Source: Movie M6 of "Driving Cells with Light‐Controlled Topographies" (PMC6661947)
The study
The authors culture cells on arrays of micropillars made of a light-responsive azopolymer (pDR1M) on glass-bottom dishes. A spatial light modulator on an inverted microscope projects polarised 532 nm laser patterns onto a whole area at once, without scanning, while the sample is imaged.

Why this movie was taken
It tests a wide-area exposure through a low-magnification objective (10x, about 20 mW, 4 min) on a region carrying several living cells. The cells are probably MDA-MB-231 human breast cancer cells, the line used in this part of the paper, but this is not stated for this movie. Single panel, bright field, greyscale, no fluorescent marker. The small, regularly spaced dots are the pillars (made as 4 µm squares, 1.3 µm high). The yellow clock gives seconds, from 0 to 240 s. There is no scale bar, and the polarisation pattern used is not stated.

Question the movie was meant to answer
What happens to the pillars, and to the cells attached to them, during the laser exposure?

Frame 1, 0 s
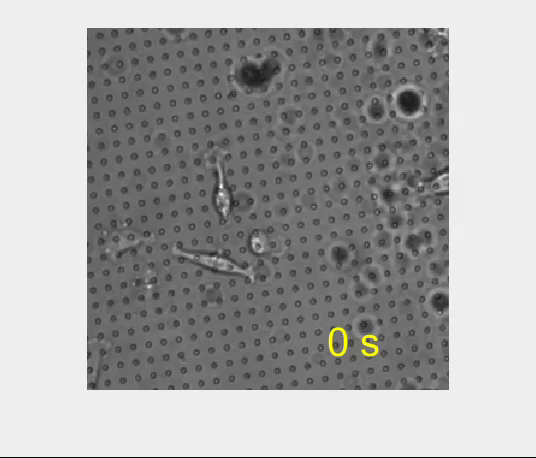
The system is a sparse group of migratory cells, probably MDA-MB-231, gripping a field of light-deformable posts. In other work, such cells hold their substrate through integrin adhesions tied to contractile actomyosin, so the cell body is stretched between its anchored ends. Azobenzene groups in the pillars are known to cycle between trans and cis forms under polarised green light, driving polymer to flow mainly along the polarisation direction. The experiment therefore asks whether the ground can be reshaped under living cells, and whether they keep their grip, retract or are damaged by light or heat.

At 0 s the pillars are compact, similar in outline and evenly spaced, with no shared direction of elongation, which gives the undeformed baseline. Two cells are clearly polarised: one has a swollen body with a long, thin process ending in a small spread tip, and the other is a spindle drawn out at both ends, each spanning several pillar spacings. Beside them, a compact cell has a thick body and a faint margin, probably a thin lamella. Flatter, fainter material nearby may be a thinly spread cell or remnants. The dark, haloed round objects lie out of focus and are probably floating or loosely attached dead cells or debris, so they are poor indicators of adhesion.

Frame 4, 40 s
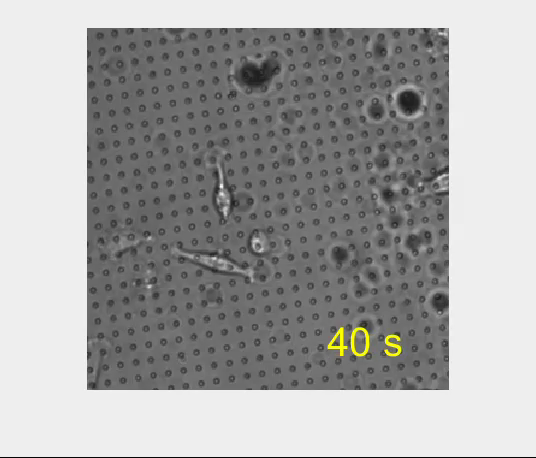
The polymer has not yet visibly yielded, and the cells keep their grip through the first 40 s. The pillars, including those beside and beneath the cells, remain compact with no common stretch axis. Azobenzene may already be cycling, but net flow builds up over many cycles, and spreading about 20 mW over a wide 10x field probably makes that slow; any deformation so far could also be too small to resolve at this magnification.

The faint, flat material is a live, thinly spread cell, to judge by its restless edge: small bright knobs appear, shift and vanish along its margin and at its pointed tip while the cell-free ground beside it stays still. These are probably ruffles or small blebs. They are present from the start, before any pillar changes, so substrate movement did not provoke them. The elongated cell keeps its process and the spindle stays drawn out between its two ends, with slight flutter where each spreads thin, so their anchors still balance cortical tension. Neither rounds up nor snaps back, which argues against abrupt detachment, though not against slower stress.

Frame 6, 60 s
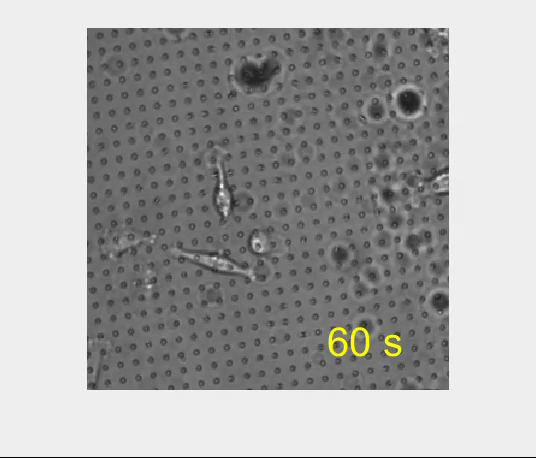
The polymer is starting to yield, and even its first movements follow a curved pattern. About a tenth of the posts have lost their compact, ring-like outline for short bars. Those above and below the group of cells, including posts beside the upper cell's long process, lengthen crosswise; those on the flank toward the debris lengthen at right angles to that; and several on the opposite flank tilt between the two. The directions already trace arcs around a point near the compact cell, so the light probably carries an azimuthal polarisation pattern. Similar bars far from any cell argue against traction and fit azobenzene cycling that now adds up to visible displacement. Most neighbours remain compact, so local dose or readiness to flow probably varies.

The cells keep their grip: the upper cell retains its process and fan-like tip, and the spindle both ends, with no rounding. The thin, flat cell keeps its wedge shape without net advance, while bright knobs go on appearing and vanishing at its margin, which fits local ruffling or blebbing better than directed protrusion.

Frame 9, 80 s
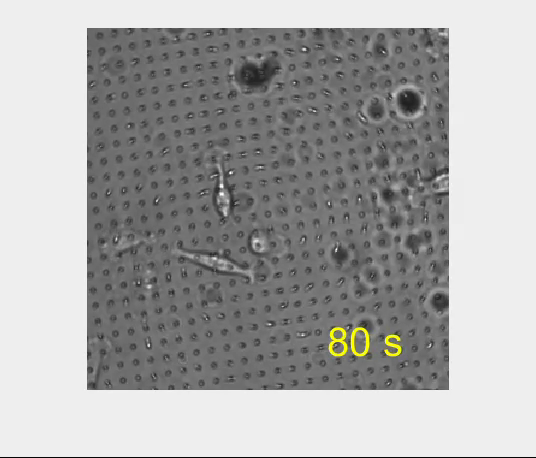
The polymer is now clearly flowing, and the concentric pattern spreads through the field: about four posts in ten have changed. Posts above and below the group of cells lengthen crosswise, those on the flank toward the debris lengthen at right angles to that, and those between tilt diagonally, as an azimuthal polarisation pattern would make them. In other work, azopolymer pillars under 532 nm light elongate along the polarisation (PMC10510105). The stretch grows steadily from the earlier bars, making a compression artefact unlikely, and its order across cell-free ground argues against traction as the main cause; pillars in a cell-free exposure from the same study also stretch within seconds. Many posts between the compact cell, the upper cell and the spindle, and many peripheral ones, change less, probably reflecting uneven light dose.

The cells do not follow these axes. The upper cell keeps its long process and fan-like tip although flanking posts stretch across it, and the spindle keeps both ends. Neither rounds up, so their adhesions probably tolerate or remodel around this early deformation. The flat cell's margin continues to flicker with small knobs.

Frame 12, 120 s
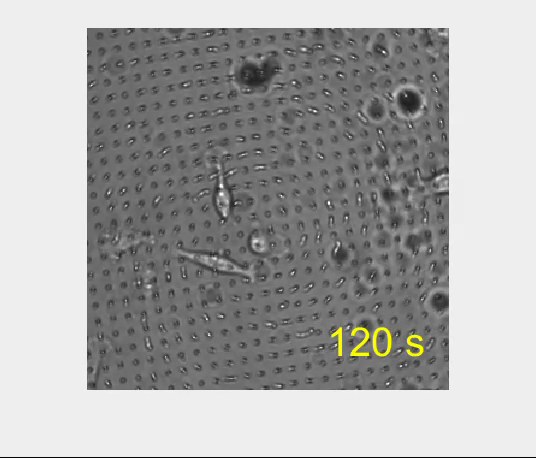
The light keeps driving polymer flow, and about six posts in ten are now stretched along the concentric arcs. Posts already elongated are longer; one in open ground below the cells nearly bridges to its neighbour. Posts between the compact cell, the upper cell and the spindle, close to the centre of the arcs, still change least, perhaps because polarisation is poorly defined or intensity low there.

The upper cell holds its process and fan-like tip as pillars lengthen around it, and the spindle keeps its axis and its forked end. The spindle's other end, toward the flat cell, is the first visible loss: its broad, pale foot has faded to about half its earlier contrast, although the tapering cell behind it is unchanged. That probably means a thin lamella is lifting or withdrawing, while the firmer adhesions behind it hold. The thin, flat cell keeps its wedge shape and shaded lower edge. Its interior begins to pale slightly, and knobs still come and go along the margin as they did before the pillars moved, so its restlessness alone is no sign of new damage. With no unexposed control, light cannot be assigned as the cause of either change.

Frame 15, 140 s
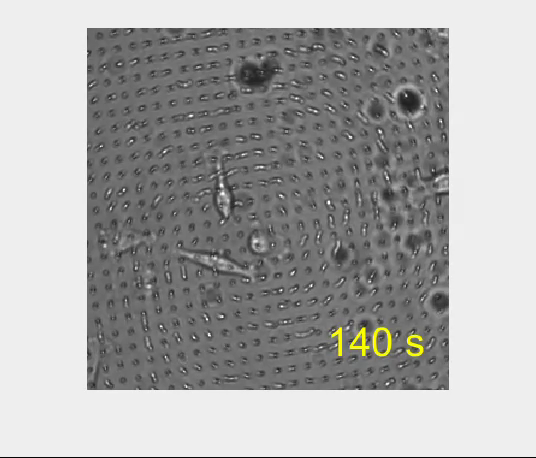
The light-driven flow is now starting to turn separate posts into broken, ridge-like tracks. Neighbouring pillars along the concentric arcs lengthen end to end and nearly meet, both in the open rows beyond the upper cell's process and in those below the spindle cell. Posts on the debris-side flank also lengthen along their arc. The ground between the compact cell, upper cell and spindle still lags.

The long axes of the cells have not realigned, but their thinnest parts are changing. The upper cell's process still runs across the stretched posts, while the fan at its tip begins to pale. The spindle's foot stays faint, and a spread cell cut off by the field edge, below the flat cell, loses the pale rim of its front. The compact cell's smooth lamellar margin starts to break into bright beads, probably ruffles or small blebs. Local lamellar withdrawal, with the main adhesions still holding, would explain the fading, though altered pillar optics may contribute. In other work, cell shape takes a few hours to adapt to reoriented wrinkles (PMC7642591), so a lack of turning here is expected. The flat cell remains a wedge with a flickering margin.

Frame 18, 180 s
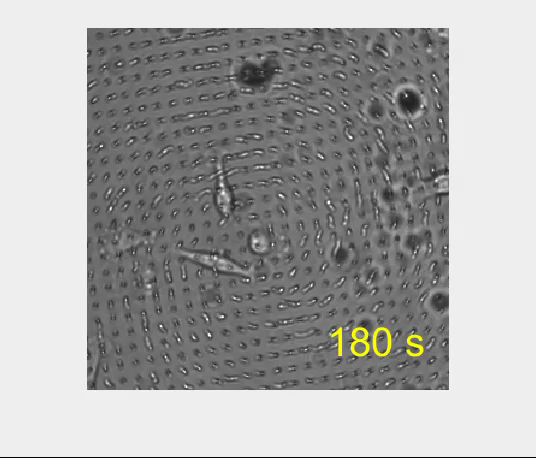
The light-driven flow now joins neighbouring posts into short, nearly continuous ridges. In open ground below the spindle cell, posts separated by small gaps at 140 s meet end to end along the arc, and rows crossing beside the upper cell's process also lengthen. Nearly nine posts in ten have changed, so few are left to yield, and stretching is on average slower than before. Many posts between the compact cell, upper cell and spindle remain short, though some right beside the compact cell have lengthened.

The cells keep their axes but give up thin membrane. The spindle's pale foot is gone, so its visible end lies about half a pillar spacing further in, and its opposite fork is paler. The upper cell's shaft still crosses the ridges, but its fan has largely faded into the background. Bright beads shift along the compact cell's lamella while its body looks rounder and fuller than at the start. Partial retraction of lamellae from firmer anchors would explain these changes; light stress, moving adhesion sites and ordinary remodelling cannot be separated here. The flat cell's interior and shaded edge are weaker, yet its margin still moves, which is a sign of life.

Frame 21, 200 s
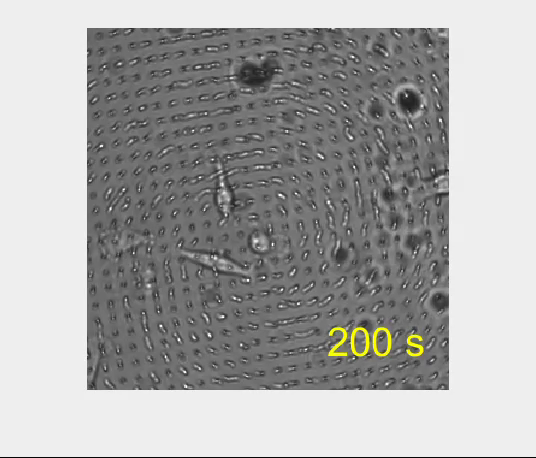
The polymer is still creeping along the concentric arcs, but this interval mostly consolidates ridges already formed. The joined posts in open ground below the spindle cell look slightly more continuous, and many outlying posts lengthen a little. Averaged over the field, stretch grows at less than half its pace between 60 and 160 s. Spreading and thinning polymer might explain this, but the slowdown could also be partly optical, since a post already drawn into a bar shows further stretch less clearly.

The thin, flat cell makes the most telling change: its margin falls quiet. Knobs that had appeared and vanished since the first frames now stay in place, while pillars elsewhere go on changing, so a frozen picture is an unlikely explanation. Ruffling or blebbing has probably stopped, through a pause, stress or loss of viability. The upper cell keeps its shaft across the ridges, with only a trace of its fan, and the spindle stays drawn out but with shortened, paler ends, so the main adhesions probably still bear tension. The compact cell's lamella is still visible, and its beads are less conspicuous.

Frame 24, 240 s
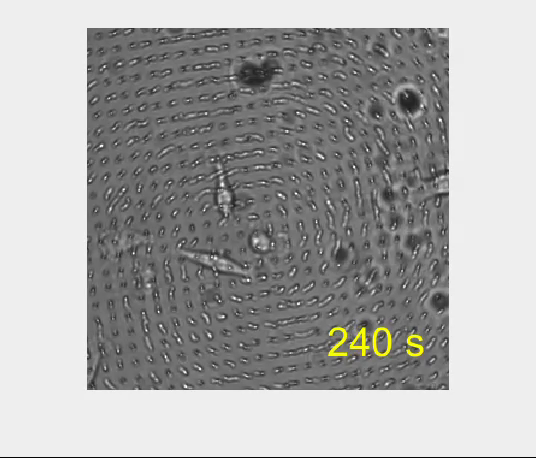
The light-driven flow continues to the end at the slow pace set after about 180 s. The arcs gain continuity, rows in the open ground lengthen, and a few posts that had stayed compact yield, so the polymer has slowed without stopping. The substrate ends as concentric broken ridges where there were separate posts.

The upper cell and spindle finish elongated and attached, but without the thin fan and broad foot they began with. The upper cell lies nearly across its ridges. The spindle crosses them at the end toward the flat cell but runs closer to parallel with several at its opposite end, so the two cells do not meet one common guidance cue, and neither turns in response. The compact cell is not wholly quiet: contrast within its body sharpens, and a bright patch appears on its lamella at the last moment, perhaps from ruffling or from posts changing beneath it. The flat cell's margin stays still and its interior is nearly as pale as the background, making its viability doubtful without proving death. Gross attachment over the exposure is supported, but mild retraction has occurred and delayed damage or later alignment remains untested.

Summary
Cells, probably MDA-MB-231, hold azopolymer pillars while light reshapes them. In other work, 532 nm light stretches such pillars along the polarisation (PMC10510105); integrin adhesions and actomyosin normally keep cells stretched. Pillars are compact through 40 s. About a tenth have changed by 60 s, already along concentric arcs that suggest azimuthal polarisation. About 40% have changed by 80 s and 60% by 120 s; many join into broken ridges by 140–180 s, and slower flow continues to 240 s. Posts between the compact cell, upper cell and spindle change least. Order across cell-free ground, and similar stretching in a cell-free exposure from the same study, argue against traction as the driver.

The upper cell and spindle stay attached and elongated without turning, but thin membrane is lost: the spindle's broad foot fades from about 90 s and its end recedes about half a pillar spacing, and the upper cell's fan fades from about 130 s. The compact cell's lamella becomes beaded at 140–180 s. The thin, flat cell has a restless margin from the first frames, which falls still after about 180 s.

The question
The movie clearly answers the pillar question: light deforms pillars across the field, stretching them along concentric arcs (from 60 s) and joining many into broken ridges (140–240 s), with flow slowed but not stopped at the end.

It only partly answers the cell question. The two elongated cells remain attached without gross collapse or realignment through 240 s, even as posts beside them lengthen, but their thin ends withdraw or lose contrast. The compact cell's body rounds somewhat, and the flat cell's margin stops moving. Without a viability marker, unexposed cells or later recording, survival is unproven, light cannot be assigned as the cause of these changes, and later alignment remains untested. In other work on hippocampal-line cells, cytoskeletal motion continued for 3 h after 60 s of light on similar pillars (PMC12188518), but dose and cells differ.

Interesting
1. Thin lamellae fade between about 90 and 200 s in the spindle, the upper cell and a cell at the field edge, while shafts and bodies persist. Weak peripheral adhesions may let go as their posts move, or light may trigger retraction; pillar contrast may mimic part of it. Confidence: moderate in the change, low in its cause. Test with labelled membrane and paxillin, comparing azopolymer with inert pillars under equal light.

2. The flat cell's margin moves before any pillar deforms and falls quiet after about 180 s, while the posts go on changing. This could be energy loss, light stress or a spontaneous pause in a cell already unwell. Confidence: moderate in the arrest, low in its cause. Test with viability and calcium dyes, plus unexposed controls.

3. The upper cell lies across the new ridges, whereas the spindle meets them crosswise at one end and more nearly along them at the other; both keep their axes. Existing polarity may outlast the new cue for minutes; shape adaptation to reoriented wrinkles takes a few hours in other work (PMC7642591). Confidence: high in non-alignment, low in mechanism. Test by following many cells for hours with labelled actin, with ridges written along or across their axes.

